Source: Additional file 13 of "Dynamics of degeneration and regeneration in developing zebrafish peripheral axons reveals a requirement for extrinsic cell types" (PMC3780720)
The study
The authors cut the posterior lateral line nerve of living, anaesthetised zebrafish larvae with a two-photon laser and film the axons afterwards, with or without Schwann cells, leukocytes or the target sensory organs (neuromasts, which contain hair cells).

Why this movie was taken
It belongs to the tests of the role of target hair cells. According to the caption, hair cells of a neuroD::GFP; brn3c::GFP larva were ablated with a two-photon laser before the nerve was cut at 78 hours postfertilization (hpf). neuroD::GFP labels lateral line axons and brn3c::GFP labels hair cells; both are GFP, so they share one grey channel. Single panel, 20X objective; each frame is a projection of a confocal stack. Stated interval 20 min, from 78 to 96 hpf; the 62 frames would span slightly longer at that interval. No clock or scale bar. Identification rests on file number and caption; the unlabelled frames cannot exclude a similar movie from the set using chemical hair cell removal.

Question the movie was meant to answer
How do the cut axons behave over time when the hair cells they normally innervate have been removed beforehand?

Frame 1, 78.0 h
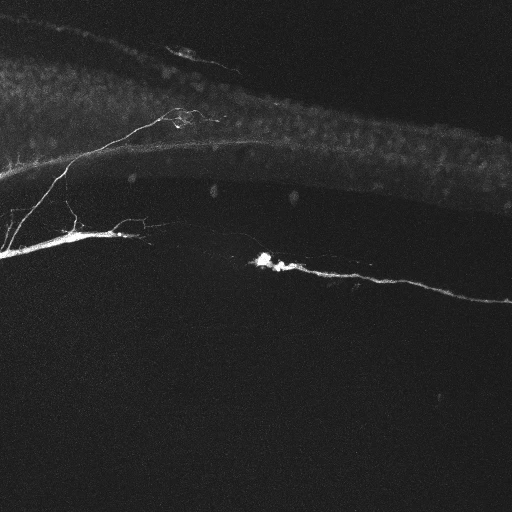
The posterior lateral line nerve carries water-motion signals toward the brain: hair cells in skin neuromasts excite sensory axons whose cell bodies sit in a ganglion behind the ear. neuroD::GFP marks these axons, and more dimly what are probably spinal cord neurons dorsal to the nerve; brn3c::GFP would mark hair cells. An axon piece severed from its cell body normally undergoes Wallerian degeneration, while the stump still attached can regrow, usually along the Schwann cell path. The experiment asks whether either response depends on the target hair cells.

The nerve has been cut. The thick bundle toward the head, presumably the proximal stump, tapers to a frayed end with fine processes, which could be early sprouts, existing branches or spared fibres; one very thin thread runs toward the far side of the gap. The distal segment ends in bright, swollen lumps at the wound, probably injured axoplasm that has rounded up, but is otherwise continuous, so degeneration has not visibly spread along it.

A branch leaving the nerve proximal to the cut climbs dorsally and ends in a basket, probably around a neuromast. No bright hair cell cluster fills it, which fits the ablation, but shared GFP makes this weak evidence, and the distal axons' own targets are not identifiable here.

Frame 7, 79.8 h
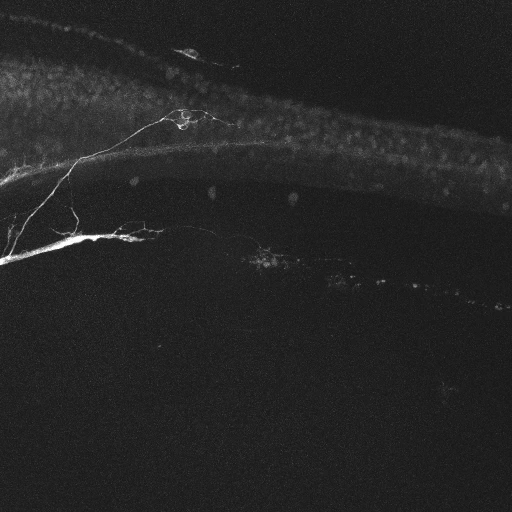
The distal axons are undergoing Wallerian degeneration. The swollen wound end broke into granular debris first, by about 78.6 h, while the rest dimmed and thinned but stayed largely continuous until about 78.9 h; beads and gaps then spread along the whole visible length, leaving scattered fragments. A quiet lag followed by rapid fragmentation fits what is known elsewhere: a severed axon runs out of the survival factor NMNAT2, SARM1 destroys its NAD⁺, and calcium-activated proteases dismantle the cytoskeleton. So hair cell loss beforehand, if complete, did not prevent degeneration; without a control, its effect on timing is unknown.

The granular cluster at the wound is probably debris, perhaps inside unlabelled phagocytes. The patch slightly off the nerve track is less certain, because faint signal already lay there at 78.0 h, before the axons broke up.

The axons still joined to their cell bodies survive, including the basket, where faint rounded outlines are now visible. The stump's fine processes have rearranged and extended slightly, without clear bundle regrowth. The thin thread is easier to trace than at the start, and a fine beaded line beyond the wound lies in series with it. A fibre that outlasts its fragmenting neighbours is probably spared and still attached to its cell body.

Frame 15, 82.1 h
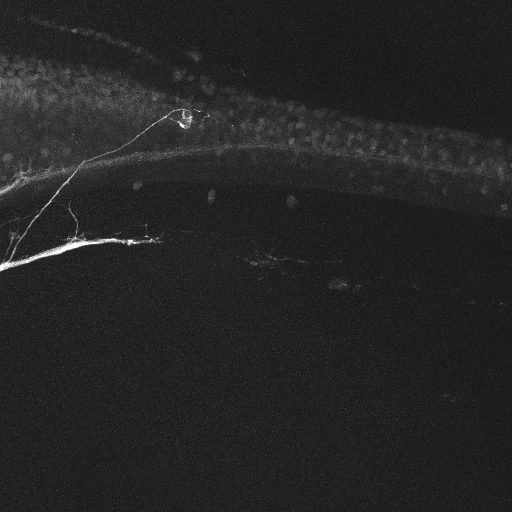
The larva is now clearing its dead axons while the living stump starts to reorganise. The distal fragments thin out steadily and are mostly gone by 81.8 h, and the wound debris shrinks. Macrophages, Schwann cells and skin cells can all engulf axon debris in zebrafish, but none is labelled here. The patch just beyond the wound behaves differently: it roughly doubles in brightness while the debris vanishes, and becomes smoother at a fixed site. A phagocyte filling with fragments could do this, but so could resident cells switching on GFP, such as hair cells.

The stump's bundle edges forward and becomes lumpy near its tip, filling the stretch its fine processes had already reached. Some side processes dim or retract, so axons are probably consolidating along favoured sprouts, with no bundle yet bridging the gap.

The thin thread stays traceable across the gap until about 81.5 h and runs in series with a fine line distal to the wound, which has outlasted the fragmented axons around it. This favours one spared fibre over residual debris. The stretch across the gap is close to the detection limit by 82.1 h. A dorsal cell or ending dims abruptly after 81.2 h, so focal drift may contribute to such losses.

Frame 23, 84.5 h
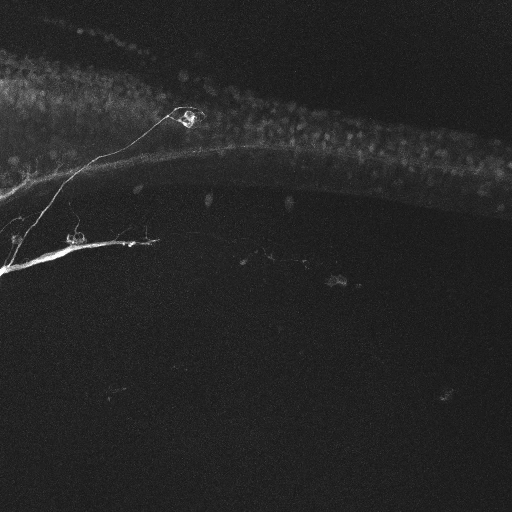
The stump pauses at its front and remodels behind it. The leading tip barely advances, while fine side processes appear, retract and form a small arch near the end, and the brightest, thickest part of the bundle begins to end nearer the head. Farther back, a tangled tuft becomes a cluster of loops by 83.6 h, and the dorsal basket tightens and brightens. Lateral line endings are known to wrap hair cells this way, so these loops may surround neuromast cells, perhaps with new hair cells emerging, but shared GFP cannot show it.

The thin thread reappears: at 83.0–83.3 h it can be traced across the gap, apparently continuous with the fine line beyond the wound. This makes a spared or pioneering axon more likely than debris, though its far end shows no clear advance.

Wound debris condenses into a compact body by 83.0 h and shifts steadily toward the head, consistent with a phagocyte carrying it. The distal patch instead stays put, keeps brightening by well over half, and resolves into two adjoining bright-rimmed outlines by about 83.0 h. That looks more like a pair of GFP-making cells, probably hair cells, than packaged debris. Faint granular patches away from the nerve track are of unknown identity.

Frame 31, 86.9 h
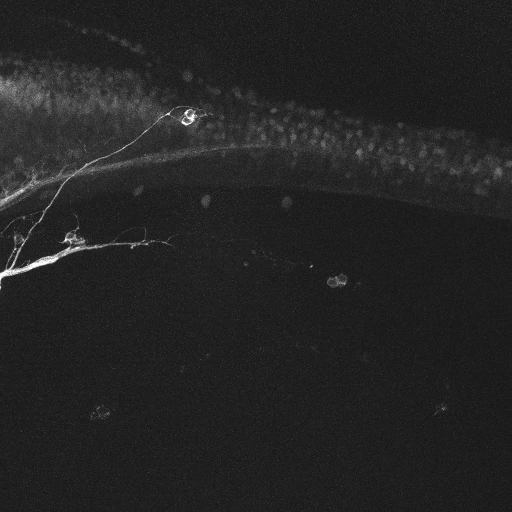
The stump is probing forward with fine sprouts while its thick bundle withdraws behind them. From about 85.4 h, thin processes extend slightly past the old tip, and by 86.9 h the leading one curves and forks. The terminal bundle meanwhile loses nearly half its peak signal since 84.5–85.1 h and narrows, but the nerve nearer the head and the uncut dorsal branch keep theirs. Bleaching or focus alone would not do this, so axons are probably retracting, or axoplasm is moving into exploratory branches. The side process persists as an arch.

The distal pair roughly doubles in brightness and shows two clear, rim-bright bodies, like hair cells in the brn3c::GFP line, which labels membranes. Similar paired outlines stand in the dorsal basket, although wrapping axons could contribute there. They may be replacements made by dividing supporting cells (PMC3475690), cells that survived ablation, or ordinary additions: in this paper's movie with hair cells left intact, new ones also appear beside the degenerating nerve (Additional file 6).

The fine distal line can still be followed back into the gap at 86.3 h, then looks beaded, with a bright terminal dot by 86.6 h. It may be failing, or may simply lie near the detection limit. No regenerating bundle has crossed the gap.

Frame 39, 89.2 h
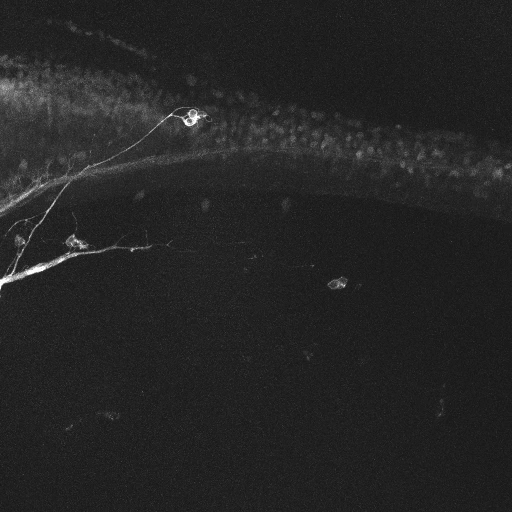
The stump is still exploring with fine axons while its main bundle keeps withdrawing. The thick part now gives way to a thin strand nearer the head, close to the tuft. Its leading sprout changes curvature and forks again at 88.6–88.9 h. A faint thread can be followed across most of the gap toward the fine distal line at 87.4 h and again at 88.9 h. By 89.2 h only stretches are traceable, so this fibre probably sits near the detection limit. Its return argues against failure of the distal axon. It could be a spared axon or a pioneer, but the main bundle has not followed it.

The distal pair stays in place and bright-rimmed while its outline becomes more angular. This fits resident hair cells better than a wandering phagocyte. In the dorsal basket two strong ring-like outlines persist, with endings reshaping beside them, and a single rounded body is now distinct beside the base of the dorsal branch, perhaps another hair cell site.

Granular patches far ventral to the nerve change shape between frames but keep to roughly the same places. They could be tissue macrophages or autofluorescent pigment cells; nothing here shows that they carry axon debris.

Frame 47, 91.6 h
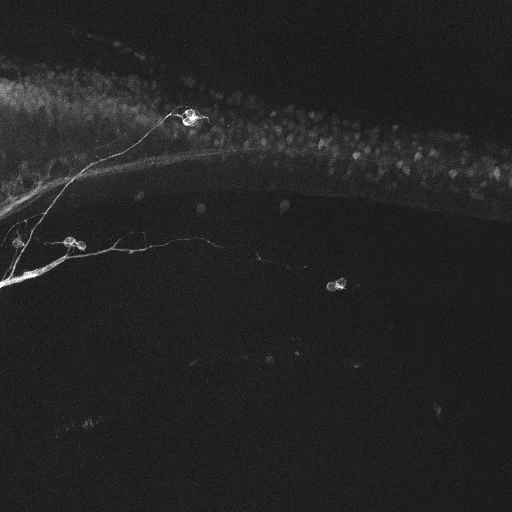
The stump now has a traceable axon bridging the gap. Its forked leading sprout resolves into a single forward process by 90.1 h, and the brighter, thicker part of this process then advances steadily along the course of the faint thread. By 91.3–91.6 h the two together form a nearly unbroken, bent line through the wound site and into the fine distal line. That line's far end has not advanced, still stopping short of the distal pair, so the sprout probably either grew along a faint pre-existing axon or is that axon thickening and filling with GFP. Known pioneer axons guide followers this way, but only a thread has crossed, not the bundle.

The distal pair brightens by about half and its two rounded, adjoining outlines sharpen, while the tuft beside the stump resolves into a similar pair. Cells that keep gaining GFP hours after the debris has gone are unlikely to be debris-filled phagocytes, so these are probably hair cells, perhaps replacements made by dividing supporting cells. Removing hair cells beforehand, if complete, has therefore not prevented outgrowth, but returning targets could be influencing it by now.

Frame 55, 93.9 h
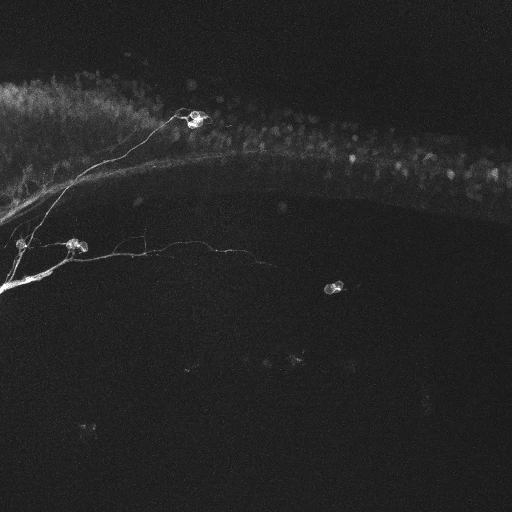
The bridging axon strengthens through the wound while its far end loses reach. The thick, bright-tipped process from the stump keeps advancing along the faint fibre; a short break ahead of it at 91.9–92.5 h is closed by 92.8 h, and the stretch across the gap is clearly brighter by 93.0 h and stays so at 93.9 h. Probably a regrowing axon is overtaking an older thread, although the thread itself may be thickening. The faint tip beyond the wound meanwhile withdraws, mostly by 92.2–92.5 h, and then holds, ending farther from the distal pair.

The stump also tests a second route: a fine straight process leaves the old bundle tip at 91.9 h, is shorter at 92.5 h, and reaches farther by 93.6 h. This is exploratory extension and retraction, with no thick bundle following.

The distal pair persists without visible axon contact, and from about 92.8 h a short stub shows on its far side. If these are hair cells, their survival so far does not need these axons, and their presence has not been enough to draw the nearby tip in. Young hair cells are known to put out short basal projections even when afferent axons are missing (PMC4441055), which this could be. The dorsal basket's rounded outlines rearrange slightly, with its axon intact.

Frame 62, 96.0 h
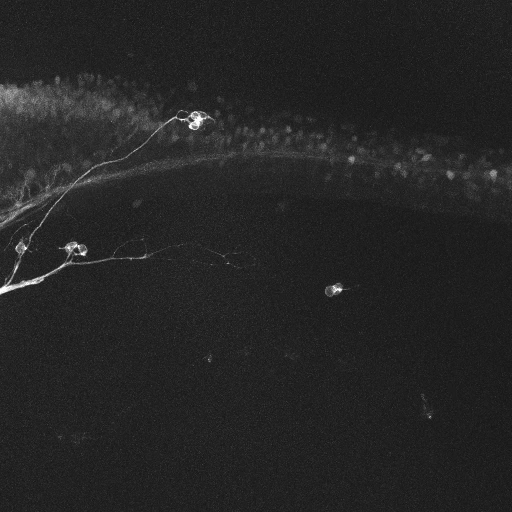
The stump is replacing its single lead with a branched, unstable front. A bright node on the bridging axon, short of its distal end, is present by 93.9–94.2 h. A downturned branch leaves it, faint at 94.2 h and clear by 94.5 h, with a swollen tip at 94.8–95.1 h, while the old tip beyond fades and is largely gone by 95.7 h. At 96.0 h the node still carries two arms that curve toward each other. This looks like a growing end stalling and branching. The arched stretch across the wound dims too, so its earlier strengthening has not lasted. Meanwhile the second, straighter process extends as a beaded thread almost to the fork by 96.0 h; whether the two touch is unclear. Behind both, the thick bundle's blunt end has drawn back toward the head past the tuft, leaving a thin strand.

The dorsal basket now shows several distinct rounded outlines, consistent with more than one pair of hair cells wrapped by axon endings. The short process on the far side of the distal pair lengthens between 94.2 and 95.1 h, as a young hair cell's projection might, though its origin is not shown.

By the end, then, cut axons have degenerated and fine processes have entered and crossed the wound despite prior ablation, possibly along a spared fibre. No bundle has, and without a control the missing targets cannot be blamed.

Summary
The lateral line nerve carries signals from neuromast hair cells toward the brain, and each axon depends on its cell body. At 78.0 h the cut leaves a living stump and a severed distal segment. After a brief lag, the distal axons fragment from about 78.9 h, and most debris is cleared by 81.8 h. This matches Wallerian degeneration followed by engulfment, although no phagocytes are labelled. One hair-thin fibre across the gap is visible from 78.0 h and outlasts the fragmentation, so it was probably spared.

The stump's bundle first edges forward, then its thick part withdraws toward the head from about 83 h to the end, while fine sprouts probe ahead from about 85.4 h. From 90.1 h a thicker process advances along the faint fibre, and by 91.3–92.8 h a continuous axon crosses the wound. Its far end retreats at 91.9–92.5 h, it branches from 94.2 h, and a second process approaches by 96.0 h. No thick bundle crosses.

Rim-bright rounded outlines meanwhile appear at several sites: in the dorsal basket from about 79.8 h and in the distal pair from about 83.0 h. They are probably hair cells, either replacements or ordinary additions, although wrapping axons could contribute to the signal in the basket and tuft.

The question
The movie answers this partly. With hair cells ablated beforehand, the cut axons still degenerate distally (78.0 and 82.1 h), and stump axons still sprout and send a thin process through the wound (86.9 and 91.6 h). So, if ablation was complete, neither response strictly needs hair cells to be present at injury. Regrowth remains sparse and unstable, with no visible contact with the distal pair by 96.0 h. In the paper's movie with hair cells intact (Additional file 7), several fibres regrow past the neuromast as a bundle, but that is another larva, magnification and nerve position, and the authors report no change in regrowth velocity after hair cell ablation (Additional file 11 caption).

The movie cannot show whether missing targets changed the timing, amount or accuracy of these responses: there is one larva and no matched control, ablation cannot be verified, a spared fibre is likely, and hair cells have probably returned.

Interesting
1. Hair cells may differentiate without visible innervation. The distal pair brightens more than twofold between 79.8 and 82.1 h while nearby debris vanishes, then about sixfold more by 95.7 h, at a fixed site already faintly marked at 78.0 h. This contrasts with copper-treated larvae, in which removing the whole ganglion prevented most hair cell regeneration (PMC7612129); brief denervation, or cells already committed, may explain the difference. Fairly confident that these are GFP-making cells, less so that they are replacements: new hair cells also appear beside the degenerating nerve in an unablated larva (Additional file 6). Test: separate hair cell and axon colours, with a division marker.

2. The stump's thick bundle retreats from its tip toward the head for some 13 hours while fine sprouts advance. Peak signal near the tip falls to about a third, but the nerve nearer the head and the uncut dorsal branch show no comparable loss, so bleaching or focus is an unlikely cause. Some axons may be withdrawing while others explore, or axoplasm may be redistributed. Confident of the retreat, unsure of the cause. Test: label single axons sparsely, with a second volume marker.

3. A short process grows from the far side of the distal pair from about 92.8 h, toward a separate faint mark present since the start. Young hair cells are known to extend transient basal projections, even without afferents (PMC4441055); an axon ending is the main alternative. Low to moderate confidence. Test: image it in two colours at high resolution, then ablate the pair and see whether it disappears.

